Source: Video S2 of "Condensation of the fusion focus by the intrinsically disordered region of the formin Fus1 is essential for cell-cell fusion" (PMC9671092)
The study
When fission yeast (Schizosaccharomyces pombe) cells are starved of nitrogen, they pair and fuse. The formin Fus1 assembles actin that concentrates secretory vesicles for local cell wall digestion between partners. The authors ask what an intrinsically disordered region (IDR) of Fus1 does, by deleting it or swapping it for other domains.

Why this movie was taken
It compares homothallic (self-mating) strains with normal Fus1 (WT, left) or Fus1 whose IDR is replaced by CRY2-PHR (middle), a plant domain that oligomerises in blue light, or CRY2-olig (right), a mutant that oligomerises more strongly. Top row, labelled BF: transmitted light (DIC). Bottom row: GFP; each Fus1 version carries sfGFP at its C terminus, so green shows where Fus1 is. Coloured arrows were added by the authors to mark cell pairs. Filming starts about 4 h after starvation; the clock is hours:minutes, from 00:00 to 15:00, one frame every 5 min. Cells receive blue light at each time point. Scale bar 5 µm.

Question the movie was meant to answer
How do Fus1 distribution and the behaviour of mating pairs over time compare between the three strains?

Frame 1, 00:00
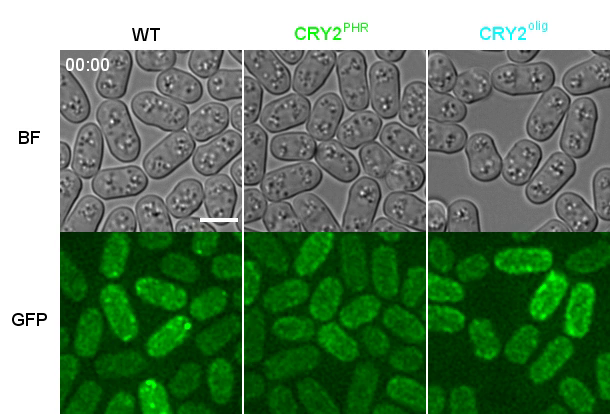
These starved, self-mating fission yeast cells are entering the sexual programme, but no pair has visibly fused. About 4 h without nitrogen, they are short rods full of refractile granules, probably storage droplets and vacuoles. No zygotes or spores are evident.

From other work, starvation and pheromone from the opposite mating type switch on Fus1. Partners grow toward each other and touch at their tips. There Fus1 nucleates linear actin filaments that gather into an aster, the fusion focus, along which myosin V carries vesicles of wall-digesting enzymes. Keeping the enzymes at one spot should pierce the wall between partners without bursting either cell.

The experiment asks whether self-association, supplied by light-clustered CRY2 domains, can replace the IDR in building that focus, and whether stronger clustering changes the result.

Fus1-sfGFP already varies from cell to cell, probably because cells induce it at different times, although autofluorescence may contribute to the dimmest. A few WT cells concentrate Fus1 in a compact dot at or near one pole, so focusing has begun there. CRY2-PHR cells show mostly diffuse signal. Several CRY2-olig cells are brighter and mottled, with patches near the cortex and slight enrichment at some ends, but no comparable single dot.

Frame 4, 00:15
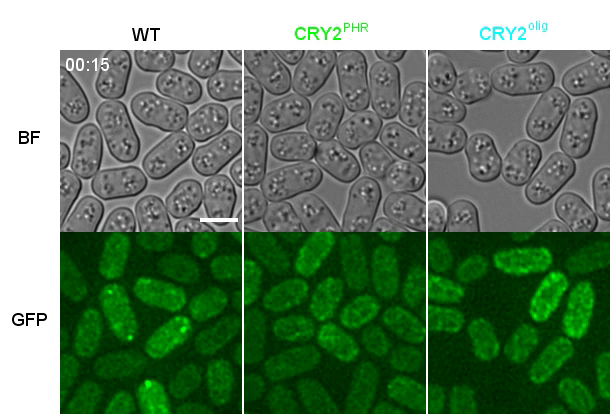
In WT cells, Fus1 forms focal accumulations that are not yet stable. The cell with the strongest polar dot keeps its Fus1 near the same pole, but the dot shifts and weakens, and by 00:15 it is replaced by smaller spots there. A neighbour shows small dots at its ends, and one of these comes and goes. This resembles the exploratory polarity sites known from other work, where active Cdc42 patches disappear and reappear elsewhere on the cortex until they settle toward a partner's pheromone (PMC6070293). That is an inference here, since a dot leaving the focal plane could also seem to vanish.

CRY2-PHR cells remain mostly diffuse, and CRY2-olig cells keep a mottled, partly cortical pattern whose patches change between time points without gathering into a lasting dot. In other cells CRY2-olig clusters strongly after brief blue light, whereas CRY2-PHR in the cytoplasm can cluster poorly (PMC5482817), so the mottling may reflect small clusters, but neither domain has yet produced a visible focus. No strain shows clear tip outgrowth or fusion, which fits cells still seeking partners.

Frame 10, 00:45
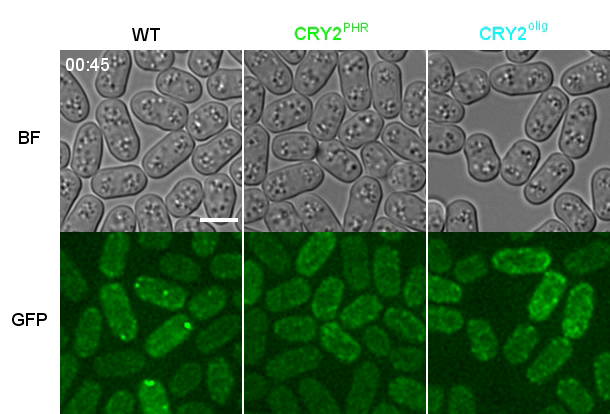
WT cells repeatedly rebuild Fus1 foci at the same poles, so they have a preferred site but not yet a stable fusion focus. The cell with the strongest accumulation gathers its spots into one dot, loosens it by 00:40, then shows a compact dot again at 00:45. Another alternates between dots and a broader cap at one pole, while a third now carries several small dots, including one away from its ends. Probably, Cdc42 patches keep recruiting Fus1 while partner pheromone is still too weak to lock one in place; movement through the focal plane could add to the flicker.

CRY2-PHR Fus1 remains largely diffuse. CRY2-olig Fus1 reaches the cortex, and one cell enriches it broadly at one end for about 15 min before it weakens, never condensing into a dot. That cell can therefore polarise Fus1, at least briefly, without focusing it. The rods have barely changed shape, and no pair has fused.

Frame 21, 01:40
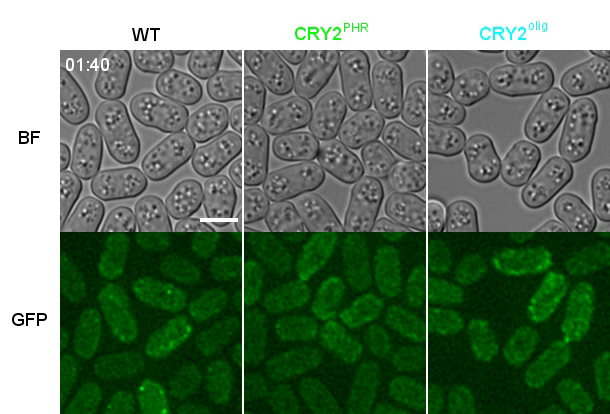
WT cells still search rather than commit, and even a well-formed Fus1 focus comes apart. The cell with the strongest dot holds Fus1 compactly near its preferred pole through about 01:20. The accumulation then slides along the cell side and loosens, leaving several small spots by 01:40. Its neighbours also alternate between dots, caps and scattered spots. Probably WT Fus1 condenses readily wherever polarity machinery recruits it, but the site moves on without enough partner pheromone.

CRY2-olig cells now bias Fus1 toward ends that touch neighbours. One cell enriches an end at 00:55, loses it, then shows a small patch at the same end, against its neighbour's tip, at 01:30 and 01:40. This may be the start of pairing, but it is weaker than WT dots and may not last. CRY2-PHR cells remain mostly diffuse, with faint enrichment at a few ends by 01:40, so they may be starting to polarise too. No pair has fused.

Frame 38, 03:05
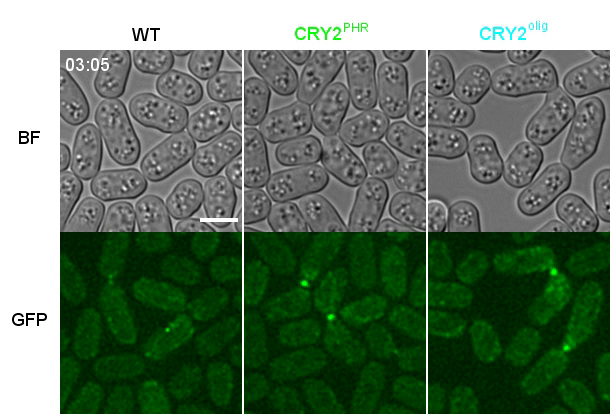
Pairs in both CRY2 strains have now committed to a partner and built a compact Fus1 focus at their contact, so CRY2 can gather Fus1 without the IDR. Two CRY2-olig pairs enrich facing tips from about 01:55 to 02:10, then narrow this broad zone to a bright dot by 02:50 to 03:05. The contact enrichment seen at 01:40 therefore did last. Two CRY2-PHR contacts follow a similar course, from weak tip signal to dots by 03:05. Cortical mottling fades in the CRY2-olig partners, suggesting Fus1 is drawn to the focus, though bleaching may contribute.

Facing tips also extend, most clearly in the upper CRY2-olig pair. Probably partner pheromone stabilises polarity first, then Fus1 clustering and actin assembly tighten the focus.

WT cells still shift small foci around, with only weak spots at one end-to-end contact. This lag probably reflects pairing time in this field, not poorer focusing. No pair has visibly fused.

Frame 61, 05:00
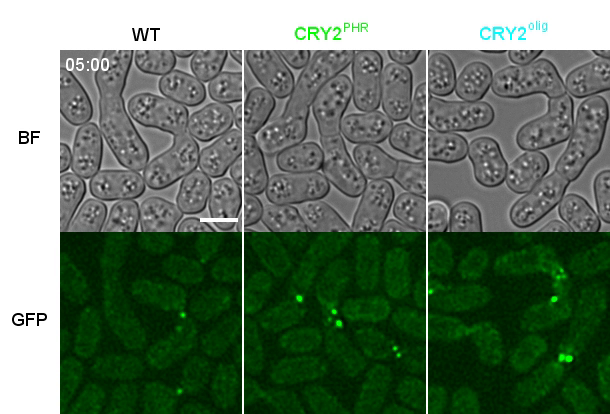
The first WT pair has fused and dismantled its focus, while CRY2 foci persist and come apart at their contacts. The WT end-to-end pair, with weak spots at 03:05, tightens Fus1 to one dot by 03:25, loses it by 04:20, and becomes one continuous, wide-necked cell. This supports a pairing-time lag. In other work too, the focus disappears after fusion and the neck widens as the zygote blocks further mating (PMC7815208). A second WT pair and a third, at the lower edge, now hold foci of their own.

The upper CRY2-PHR pair also appears joined, yet a compact dot remains, shifted into one partner, so Fus1 clusters probably outlast fusion there. Two other PHR contacts split their signal into separate dots from about 04:40.

The first CRY2-olig pairs still seem divided by a wall after about two hours with foci. In the upper pair a bright dot leaves for one partner while small spots remain in the other; the lower holds two adjacent dots. Strong oligomers probably stick together but are poorly anchored or renewed, scattering vesicle delivery; separate dots could also be each partner's own misaligned focus.

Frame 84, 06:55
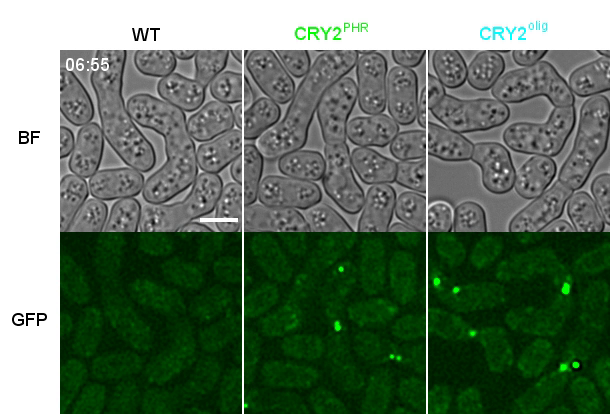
WT pairs now complete the cycle of focusing, fusing and clearing Fus1, while CRY2-olig pairs remain blocked despite large Fus1 clusters. The second and third WT pairs lose their foci between 05:00 and 05:35 and become continuous, wide-necked zygotes. A fourth pair focuses Fus1 from about 05:00 to 06:30, and no bright WT focus remains by 06:55.

A second CRY2-PHR pair, at the lower edge, builds a focus from about 05:00, and its wall is no longer visible by 06:45, although a bright dot remains inside. In the first fused PHR pair, the leftover dot drifts deep into one partner and persists until about 06:15, then fades into faint patches. Fus1 clusters thus outlast fusion in both, probably because they disassemble slowly. At an unfused PHR contact, one partner's dot leaves between 05:20 and 05:25 and reaches that cell's far end by 05:35, while bright signal stays at the contact.

CRY2-olig dots near contacts repeatedly merge and separate, so the splitting seen at 05:00 was reversible. A wall still appears to divide the first two pairs about four hours after focusing, and two more pairs build foci. Probably over-sticky clusters retain Fus1 but organise actin or aim vesicles poorly.

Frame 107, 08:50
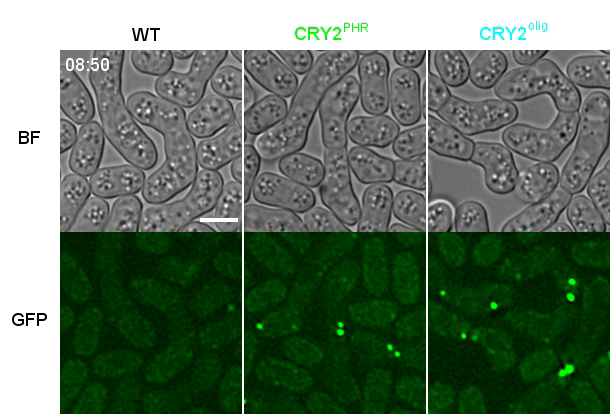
WT cells have mostly moved on from Fus1-driven fusion, whereas the unfused CRY2 pairs keep compact Fus1 clusters without opening their walls. The fourth WT pair now appears joined and carries no bright focus, while one small, late dot forms among other cells.

CRY2-olig clusters hold together but do not stay put. One travels from near a contact along its cell to the opposite end by about 07:45 and lingers nearby. At the first two contacts, dots still merge and separate, and a wall persists nearly six hours after focusing. A third pair's focus weakens into small spots with no clear opening. Probably actin delivers enzymes to shifting or misaligned sites.

An unfused CRY2-PHR pair shows a milder form. Its distant dot moves back along its cell and is no longer distinct by about 08:10; two dots then flank the wall, probably one per partner. In the upper fused PHR pair, faint patches in one half gather into a single dot by 07:05 to 07:10, which jumps to that end of the zygote by 07:50 and stays. The dot lies within the zygote's outline, so Fus1 can recluster after fusion.

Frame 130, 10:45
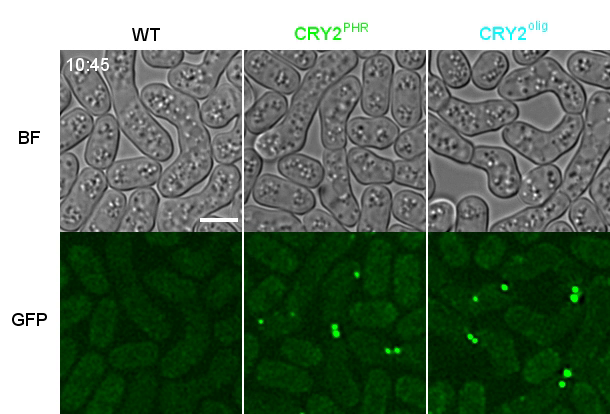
The unfused CRY2 pairs are stuck in a long-lived, unproductive attempt to fuse, whereas WT cells have shut the process down. The last small WT dot is gone by 09:10, and the joined WT zygotes remain free of bright foci, though no spores are visible yet.

At the first two CRY2-olig contacts, paired Fus1 dots keep touching and separating, while walls still appear intact nearly eight hours after focusing. The third pair's weakening, noted at 08:50, was temporary: its signal regathers and becomes two bright dots by 09:50. Each partner probably holds its own cluster; strong self-association preserves it, but actin may not keep both aimed at the same wall site. In another cell, two dots shift along its length, so clustering does not ensure anchoring.

CRY2-PHR Fus1 also stays in paired dots at two apparently unfused contacts. From about 09:40, another dot appears near the far end of one partner while both contact dots stay, and it persists, suggesting polarity sites now compete within that cell. The fused pair's end dot fades but remains.

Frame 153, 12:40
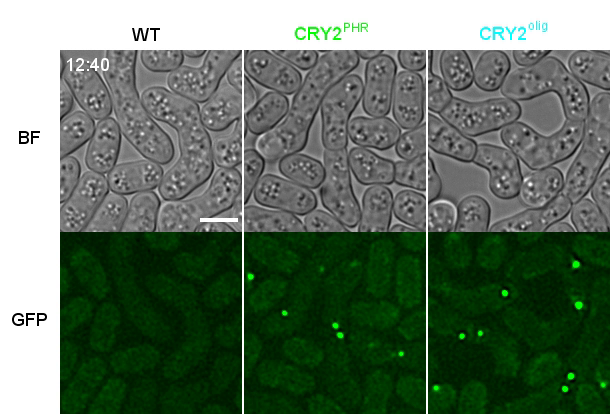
The unfused CRY2 pairs remain stalled, and in CRY2-olig their persistent Fus1 clusters merge and drift apart rather than being dismantled. In one CRY2-olig cell, two wandering dots become one near one end by 12:00, most simply by coalescing. In the upper pair, the long-lived doublet splits by 12:15: one cluster stays at the contact while the other moves up the partner's arm. The third pair's clusters also separate and sit on opposite sides of the wall. Losing alignment probably leaves vesicle delivery unpaired across walls that still appear intact after almost ten hours. Further dots appear in other cells.

CRY2-PHR clusters are less durable. One contact's doublet persists, but the competing far-end dot fades, so the contact outlasts its rival. At another contact, one partner's dot drifts away and is lost by 12:20. The fused pair's dots draw together into one that moves inward from the zygote's end.

WT remains free of foci, with no clear spores.

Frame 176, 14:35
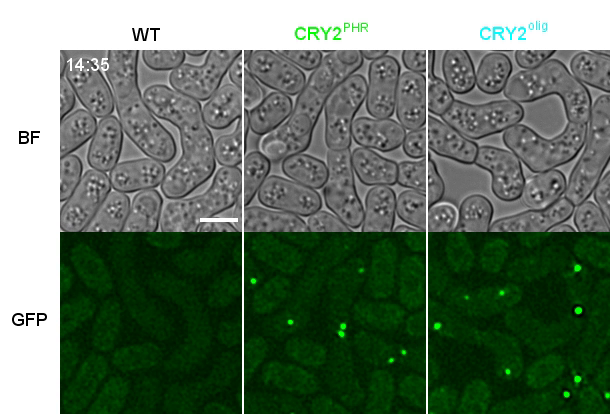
CRY2-olig partners can now lose their shared target altogether. In the third pair, the two Fus1 clusters leave opposite sides of the wall and travel to the partners' far ends, reached by about 14:00 to 14:35, so any vesicle delivery probably no longer faces the contact. In the fourth pair, one partner's large dot stays far from the contact, while new signal gathers at the wall from about 12:45 and becomes two spots flanking it by 13:45, as if the pair tries again. The retry fails: one spot moves inward by 14:15 and the other leaves along its own cell. The distant dot dims between 13:25 and 14:15, then partly recovers. Probably competing polarity sites share limited Fus1, although focus may contribute. The first two pairs keep separate or repeatedly touching dots, with walls apparently intact.

CRY2-PHR cells still retry. The partner that lost its dot by 12:20 has a focus again by 13:00, and the two dots approach and separate around the wall. The other contact's doublet persists, with weak signal back at its far end. The fused pair retains one dot.

WT remains free of foci, with no clear spores.

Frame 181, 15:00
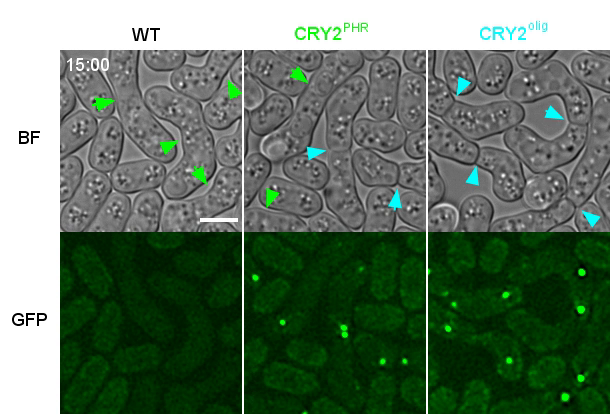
The three strains end with graded outcomes: Fus1 must cluster, but apparently not too stably, for the wall to open. The authors' arrows, which appear to separate fused from unfused pairs, mark four fused WT pairs, two fused and two unfused in CRY2-PHR, and four unfused in CRY2-olig.

WT zygotes stay free of foci, still without clear spores. In the third CRY2-olig pair, one cluster drifts about 1.5 µm back toward the contact while its partner's stays deep in the far half of its cell, so the shared target is still lost at the end. In the fourth pair the distant dot is bright again, and a weaker one lies nearer the wall. The other marked contacts keep compact dots and apparently intact walls. One CRY2-PHR doublet separates at 14:50 and rejoins by 15:00; at the other unfused contact, one dot retreats from the wall.

Probably the native IDR gives clusters enough fluidity to remain anchored and aligned. CRY2-PHR partly replaces this, whereas CRY2-olig clusters hold together without aiming wall digestion effectively.

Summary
Starved fission yeast choose a partner, focus Fus1 at the contact, and probably use actin-guided vesicles to digest the wall there. WT cells begin by searching: Fus1 dots form, shift and dissolve near poles until about 03:05. The first WT pair then focuses by 03:25, clears its focus by 04:20 and is continuous by 05:00. Three more pairs follow, each holding a focus for roughly one to one and three-quarter hours, and no bright WT focus remains after 09:10.

CRY2-olig starts mottled and partly cortical, CRY2-PHR mostly diffuse. Both build compact foci at partner contacts by 02:45–03:05, so WT's later focusing in this field probably reflects when its cells paired. One CRY2-PHR pair appears joined by 05:00 and a second by 06:45, and both keep Fus1 dots after joining. Unfused CRY2 pairs hold dots for hours; these split, touch again and sometimes leave the contact. In one CRY2-olig pair both clusters reach the far ends by 14:35 and have not returned to the contact by 15:00. Probably such clusters hold together without keeping wall digestion aligned.

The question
The movie answers this clearly for these fields, but only partly for mechanism. WT Fus1 forms transient foci that disappear around fusion (01:40, 06:55). Both CRY2 versions focus Fus1 at contacts, but the clusters persist, duplicate and wander, most strongly in CRY2-olig (06:55, 10:45, 15:00). By the authors' arrows at 15:00, as I read them, four of four WT pairs fused, two of four CRY2-PHR and none of four CRY2-olig. Clustering can therefore replace the IDR in focusing, but stronger clustering coincides with failed fusion. One field per strain, no dark or IDR-deletion control, and no actin, vesicle or cytoplasm-mixing marker leave rates and cause open. The brightest dots saturate the display, so their Fus1 content cannot be compared.

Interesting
1. CRY2 clusters travel along cells: one CRY2-PHR dot runs from the contact to the far end between 05:20 and 05:35 and later moves back. They could follow moving polarity patches or ride actin cables after detaching from the cortex. The movement is fairly clear at one image per 5 min, its cause is not. Imaging clusters with active Cdc42 and actin markers, then depolymerising actin, would separate these.

2. New Fus1 sites arise while old ones persist. A CRY2-PHR cell gains a far-end dot from about 09:40 while both contact dots stay; a CRY2-olig cell regains signal at its contact from 12:45 while its distant dot dims, then recovers. Sites may compete for limited Fus1, or partner signalling may vary during long stalls. I am fairly sure of the sequence, less of competition. Photoconverting one cluster would show whether its Fus1 feeds the other.

3. Fused CRY2-PHR pairs keep dots, and the upper one gathers faint patches into a new dot by 07:10, inside its own outline, whereas WT zygotes stay clear. Stable clusters may resist the shutdown after fusion, or the zygote may attempt to mate again; in zygotes lacking the mating blocks Mei2 and Mei3, unwanted Fus1 activity can cause lysis (PMC7815208). Persistence is fairly certain, its cause is not. Stopping blue light after fusion, with Fus1 on a light-independent fluorophore, would test this.

